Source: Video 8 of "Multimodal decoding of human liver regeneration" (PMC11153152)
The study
The authors profile human livers with acute liver failure and mouse livers injured by acetaminophen (APAP) overdose, which kills hepatocytes around the central veins. They also image the injured liver in living, anaesthetised mice.

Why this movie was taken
It is a close view of hepatocytes bordering the dead area, filmed by multiphoton intravital microscopy within 36-42 h after APAP. In these Hep;tdTomato mice, AAV8.TBG.Cre switches on cytoplasmic tdTomato (red) in hepatocytes; other cell types are not labelled. Single panel; the label "Necrotic region" marks the right side. White arrowheads, fixed in place, mark sites chosen by the authors. The printed clock runs from 0 to about 40 min. The methods describe z-stacks every 10 min for 6 h, so this clip's frame interval is uncertain. Scale bar 10 µm as printed.

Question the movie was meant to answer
What do hepatocytes next to the necrotic region do over this period, in shape, edges and position?

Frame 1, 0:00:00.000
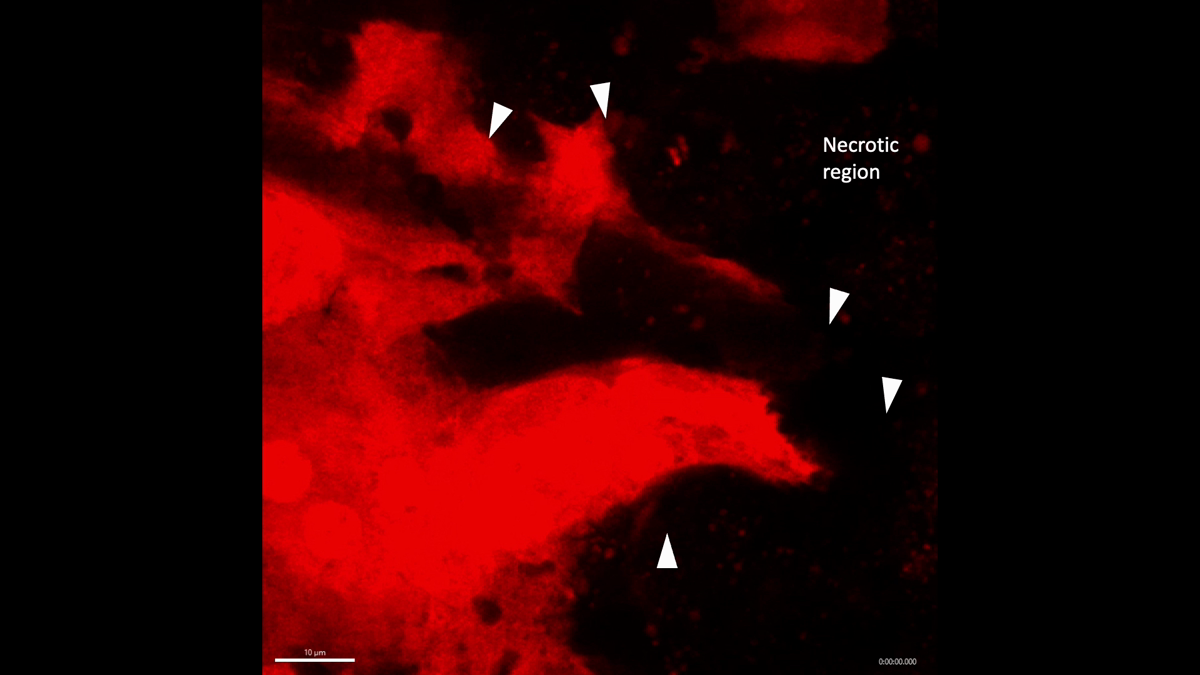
Hepatocytes at the edge of an acetaminophen wound border a zone where their neighbours have died. Normally they are compact, polygonal epithelial cells, joined into plates one cell thick and separated by sinusoids. Cells around the central vein are rich in the cytochromes that convert acetaminophen to toxic NAPQI, so an overdose kills them and spares cells farther out. The experiment asks whether these survivors stay put or reshape and advance into the dead area, which could restore tissue continuity separately from replacing cells by division.

At this first time point, the surviving hepatocytes retain cytoplasmic tdTomato, so at least their membranes hold protein in. Round, brighter bodies about 7-8 µm across are probably nuclei. The border is already far from polygonal: one hepatocyte extends a broad arm, tens of micrometres long, toward the necrotic region, ending in a ragged, tapered tip. Above it, a neighbour has angular corners and a thin strand along a dark gap. These shapes suggest motile protrusions, but a single frame cannot exclude stretched or retracting cells. The necrotic side holds only faint specks, probably debris from dead hepatocytes. Dark spaces may be sinusoids, dead cells or unlabelled macrophages, endothelium and stellate cells, which this reporter cannot distinguish.

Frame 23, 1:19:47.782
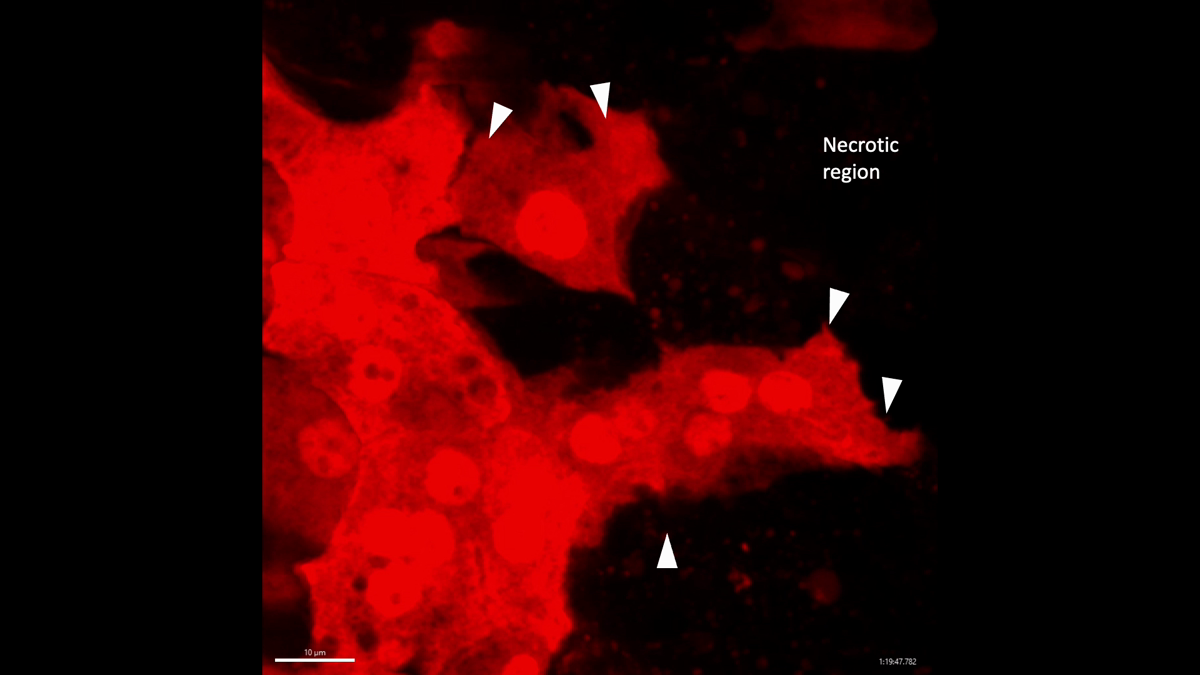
The surviving hepatocytes keep a joined front that lies farther into the necrotic region by 1:19, but only part of that gain is their own movement. The arm's tip moves about 12 µm and its tapered end becomes a broad, spiky edge. In the first ten minutes, however, the separate hepatocyte across the wound moves 3-4 µm, as far as the tip does, and between 1:00 and 1:10 nuclei, debris and front all jump about 2 µm together. Roughly 5 µm of extension remains, and a change of imaged depth may explain some of it. Several nuclei, some with dark nucleolus-like spots, now lie along the arm, so it probably contains more than one hepatocyte, not the single cell I described earlier.

The hepatocyte above now appears as a broad, angular sheet around one large nucleus and abuts its neighbour. Nuclei come into view across the field over the same period, so a plane moving into these cells is at least as likely as spreading. Its thin strand fades, by retraction or loss of focus. Actin-driven protrusion probably powers any true advance. The same study links such motility to an ANXA2-expressing hepatocyte state, which this reporter cannot show.

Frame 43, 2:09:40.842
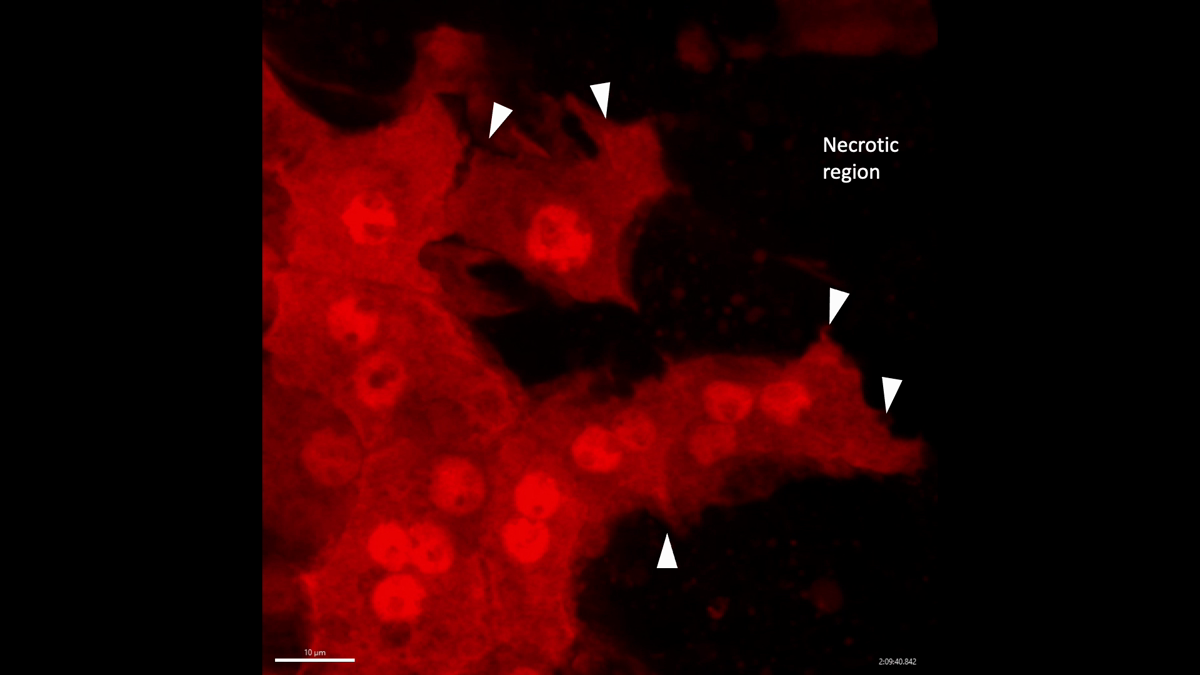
The leading hepatocytes have nearly stopped advancing, though their edges are still being remodelled. Over these 50 minutes the arm's blunt tip shifts only with the roughly 1 µm drift that nuclei and necrotic debris share. Activity moves to the flank, where by 1:40 the arm has extended a small pointed lobe a few micrometres into the dead area. A bright line runs from this lobe into the arm, probably a border or overlap between two hepatocytes, which would support collective extension. Many nuclei sit in pairs, consistent with binucleate hepatocytes, so nuclear number overstates cell number.

The upper hepatocyte keeps its broad shape, but its rear upper margin thins into strands and the gap beside its neighbour reappears, through retraction or shifting focus. Beside the separate hepatocyte across the wound, a bright body about 6 µm across appears between 1:40 and 1:50 and changes outline; it may be a fragment shed by that cell or tdTomato-containing material inside a phagocyte. The general tdTomato dimming probably reflects bleaching or depth, as the front cells keep their outlines and show no blebbing or lysis.

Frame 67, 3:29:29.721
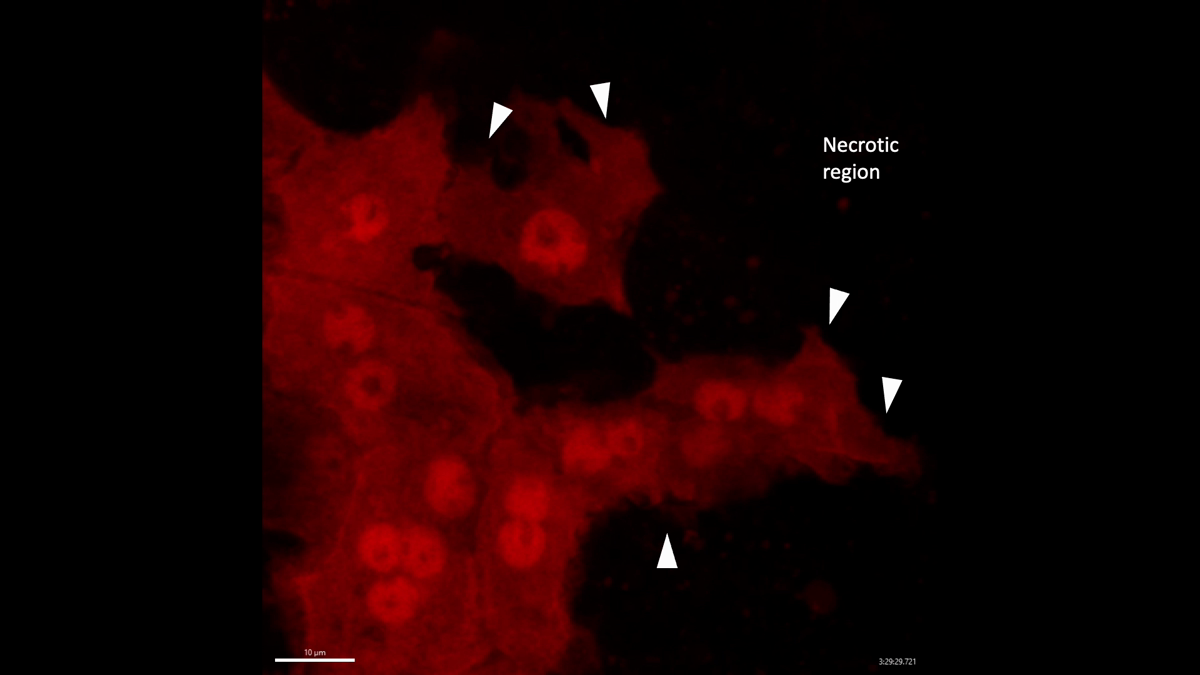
The leading hepatocytes hold the ground they gained, but the hepatocyte across the wound probably dies. Until 3:10 that separate cell keeps a sharp outline and dims only slowly, with a small rounded bulge on its margin at 3:10. By 3:20 its tdTomato has fallen by more than 90% to background, and the bright body beside it is gone too. The front cells and the debris between them stay in focus, so rupture of its plasma membrane, spilling the soluble reporter, fits better than a focal shift, although the cell could have left the plane alone. If so, hepatocytes are still being lost at this wound while its other border holds.

Over the 80 minutes the arm's tip and nuclei shift back together by roughly 1 µm, which is drift. The flank lobe stays pointed until about 3:20, then collapses to a ragged fringe as its bright line fades, so that line may have been a temporary fold. The spike near the tip broadens into a triangular lobe. The upper hepatocyte and its neighbour nearly close the slit between them, while the thin sheet in the gap fades through retraction or focus.

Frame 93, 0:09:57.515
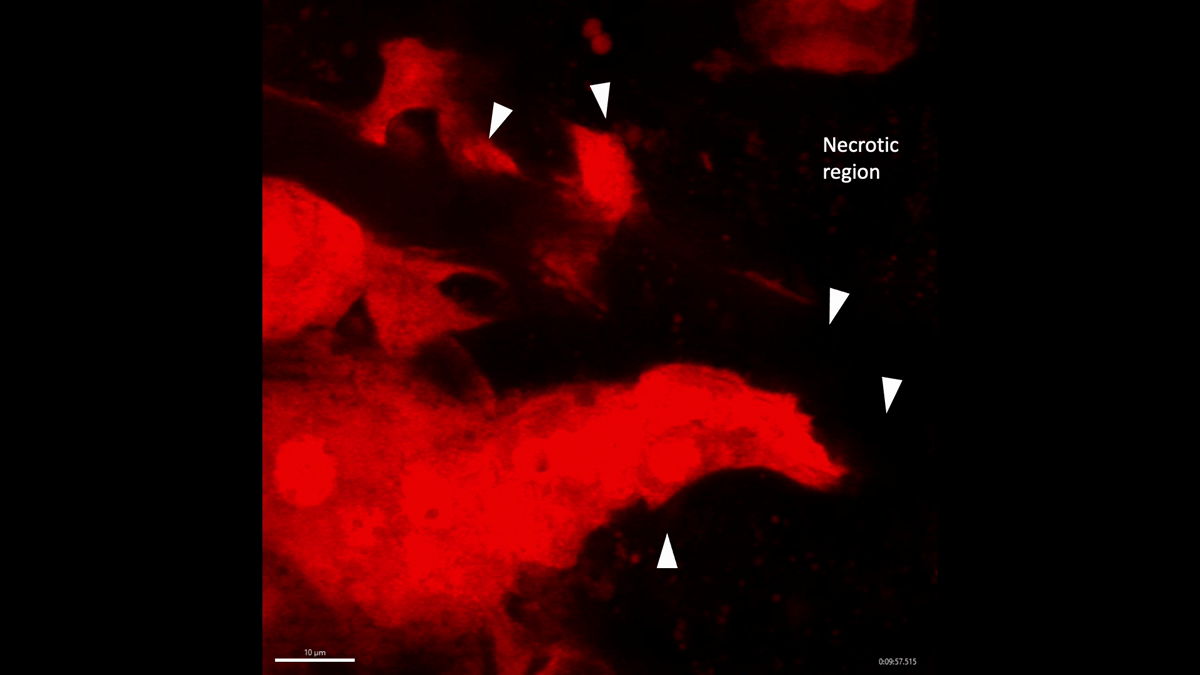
The surviving hepatocytes held their front to the end of the recording while reworking its edge. From 3:29 to about 4:20 the margin between the arm's spike and tip drew back by roughly 3 µm, leaving the tip as a ragged wisp near 4:00; the tip then refilled to about its earlier reach and the notch partly filled in. Rounded dark holes 2-3 µm wide opened along the arm's lower flank after 4:20, possibly vacuoles or unlabelled cells. The upper hepatocyte's outer corner brightened into a patch about 7 µm across by 4:39, as a thickening or overlapping cell would. Nuclei moved only with shared drift and no front cell lysed, but the hepatocyte lost across the wound never returned.

The clock then returns to zero as the movie replays. The current view is therefore the early period, not a retreat or recovery of tdTomato. The blunt tip sits about 8 µm short of its final position. Its 3 µm shift in these ten minutes is matched by the hepatocyte across the wound, now visible again, so it is mostly tissue movement. The upper hepatocytes look broken into separate patches, too abruptly for shape change alone, so depth also changes here.

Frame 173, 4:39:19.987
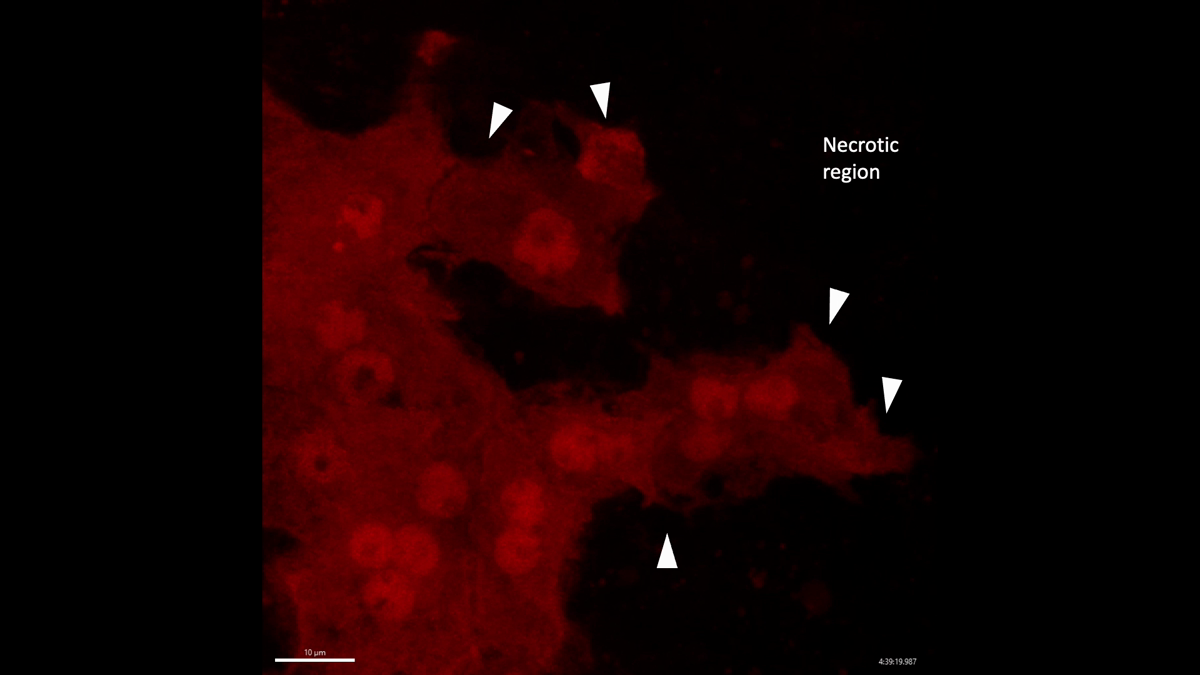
The surviving hepatocytes complete the same cycle in this replay: early extension, then hours of edge remodelling at a held front. This is not a second trial. The arm's tip gains most of its ground by about 1:40 and ends roughly 8 µm ahead of its 0:10 position. Nuclei in the arm and well behind it shift a similar 2-3.5 µm by 1:40 and then drift partly back, and necrotic debris does much the same. Shared tissue movement therefore explains a good part of the advance; the rest, a few micrometres, fits spreading of the edge ahead of nuclei that stay with the tissue.

From 1:40 onward, the slit between the upper hepatocyte and its neighbour opens and then narrows to a thin line, which suggests renewed contact, though no junction marker proves it. The strands along its upper margin give way to rounded dark bays, through retraction, lost focus or unlabelled cells pressing in. Across the wound, the separate hepatocyte again vanishes between 3:10 and 3:20, probably by lysis. The wound stays open, so these hepatocytes advance part of its border without closing it.

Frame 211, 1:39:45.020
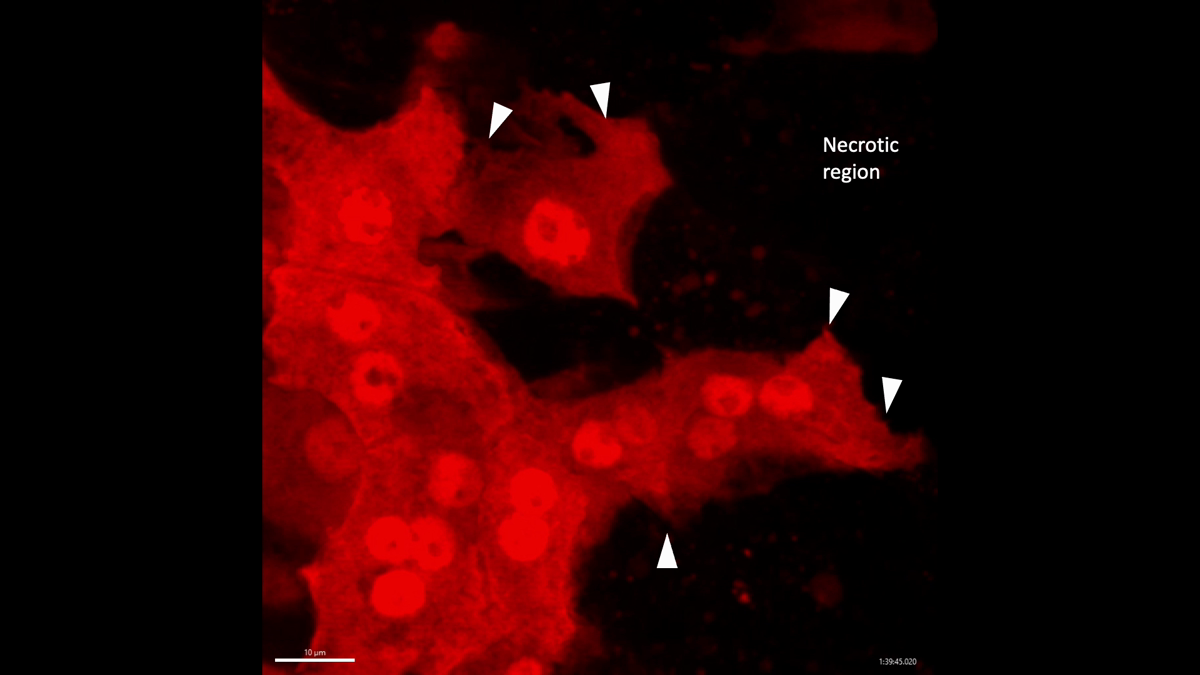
The surviving hepatocytes are shown again in their early period, because the clock has restarted; the loss of tdTomato seen at 4:39 has not reversed. The arm's tip gains about 5 µm in the first 20 minutes, about 3 µm in the next 30, and about 4 µm from 0:50 to 1:40, but these steps are not equally its own. The first is mostly tissue displacement shared by the hepatocyte across the wound. Relative to nuclei and debris, the arm extends perhaps 4 µm between 0:20 and 1:00 and under 1 µm from 1:00 to 1:40. Spreading that slows as a cell stretches against its attachments would fit, with actin pushing against rising membrane and junctional tension, though this is a guess.

The extension also coincides with a depth change: nuclei throughout the field come into view by 1:30. A sloping arm cut at a new depth would look longer, so part of the gain may be optical. After 1:00, with nuclei already visible, most of the tip's apparent movement is a jump of about 2 µm that nuclei and debris share; the upper corner's sharpening into a spike is the clearer sign of active remodelling.

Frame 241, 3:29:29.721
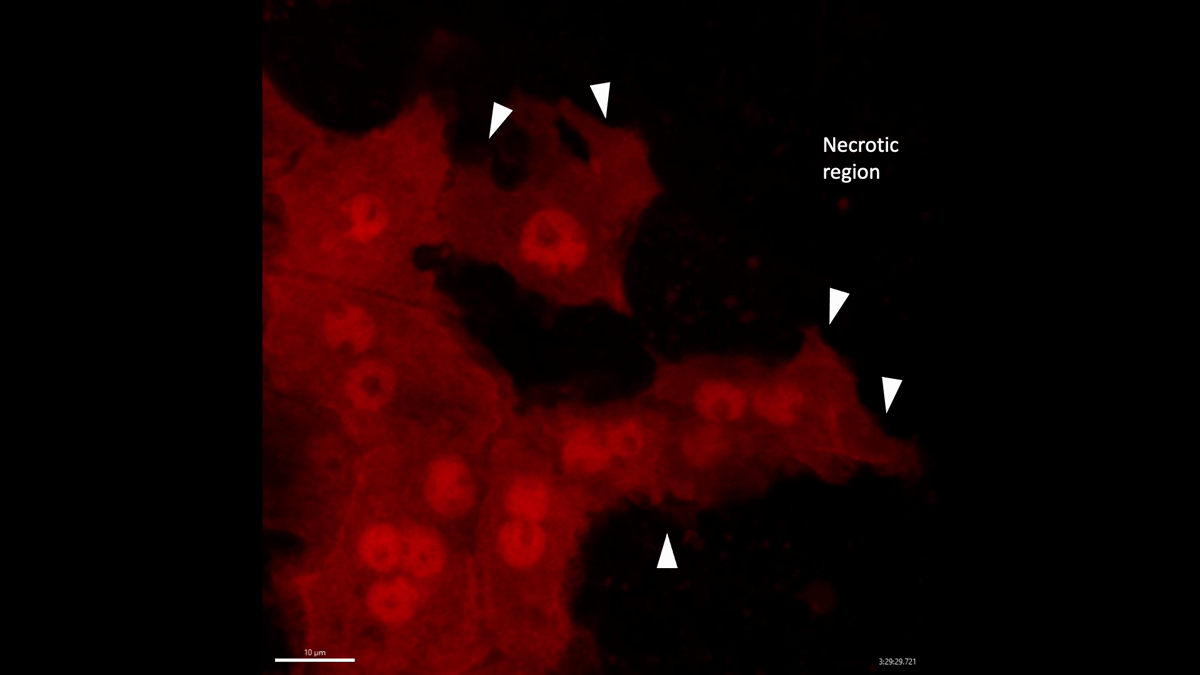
The surviving hepatocytes again hold their border, and this replay dates the steps rather than adding evidence. The arm's tip and nuclei shift back together by about 1 µm, so the protrusion neither gains nor loses ground. Its flank lobe stays pointed from about 1:40 to 3:20, then flattens to a fringe by 3:29, consistent with a protrusion that eventually loses its anchorage.

Between the upper hepatocyte and its neighbour, a slit opens by 2:10 and is narrow again by 2:40, so contact there is adjustable. From about 2:40 a rounded dark bay, 4-5 µm wide, becomes clearer in its upper margin. An unlabelled cell pressing in, perhaps a phagocyte, or a vacuole could make it.

Two losses of signal must be kept apart. The hepatocyte across the wound disappears between 3:10 and 3:20 while everything around it stays sharp, which points to lysis. Ten minutes later, at 3:29, the remnant of the sheet in the gap vanishes as a hepatocyte at the upper end of the near border and a nucleus at the far edge dim together; that step was probably focal.

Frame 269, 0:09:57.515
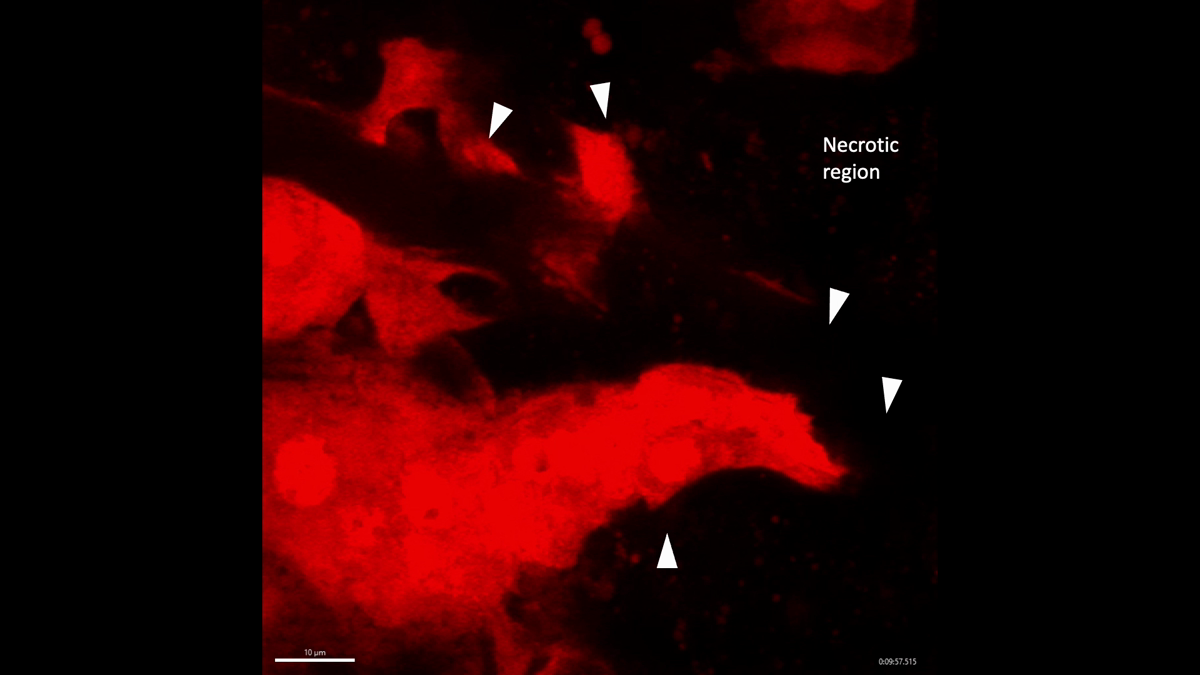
The leading hepatocytes end as they did in earlier passes, remodelling a held edge. The arm's tip frays to a wisp by about 4:00, is a rounded tongue by 4:20 and tapers again by 4:39, ending about where it began. Repeated protrusion and withdrawal, probably actin-driven, would keep the border adjustable without net gain.

The sheet in the gap reappears by 3:39 along with the hepatocyte at the upper end of the near border, so its return was probably largely focal; the hepatocyte across the wound does not reappear, which supports its death. A thin strand crosses the notch between the upper hepatocyte and its neighbour from 3:39 to 4:39. The small bay in that cell's upper margin is filled by about 4:00, so it was temporary, while a second bay, 6-7 µm wide, opens nearer the neighbour. Two different unlabelled cells pressing in turn could do this, or changing depth. The outer corner brightens from a short line into a patch about 7 µm across by 4:39, suggesting a fold, a thickening edge or an overlapping cell.

The clock then restarts. Between 0:00 and 0:10 the arm's tip shifts about 3 µm, but most of the field moves with it.

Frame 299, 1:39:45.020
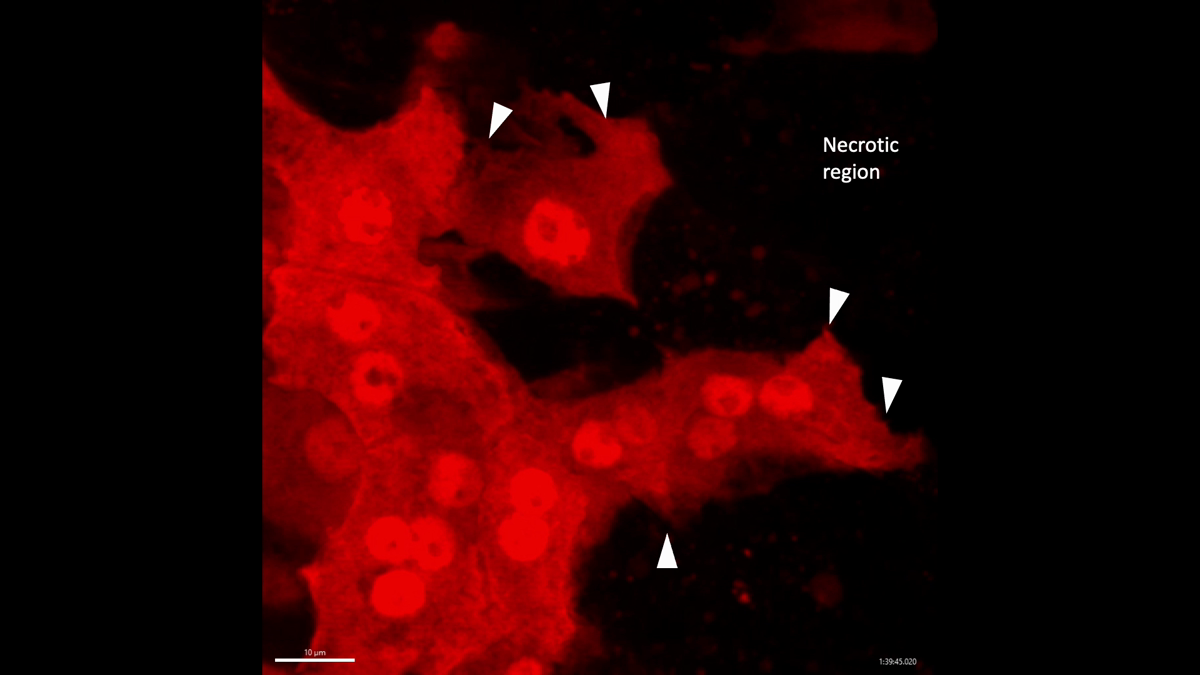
The surviving hepatocytes replay their early period, and little of the later part looks like true protrusion. Between 1:00 and 1:20 the arm's tip gains about 2.5 µm, but the arm's nuclei, the upper hepatocyte's nucleus and necrotic debris all shift roughly 1-2 µm too, nearly all of it by 1:10. The tip then slows to under 1 µm by 1:40. The sharpening corner spike remains the clearer sign of active edge remodelling.

Round dark holes in the cytoplasm, one beside the upper hepatocyte's nucleus and one in the cell below its neighbour, are clear at 0:50-1:00 and gone by about 1:30. They may be lipid droplets or vacuoles that exclude tdTomato, disappearing as the imaged depth changes. Over the same period the upper hepatocyte and its neighbour fill the gap between them, leaving a narrow dark seam by 1:20. They probably already touched at this deeper level, so the seam does not establish new adhesion.

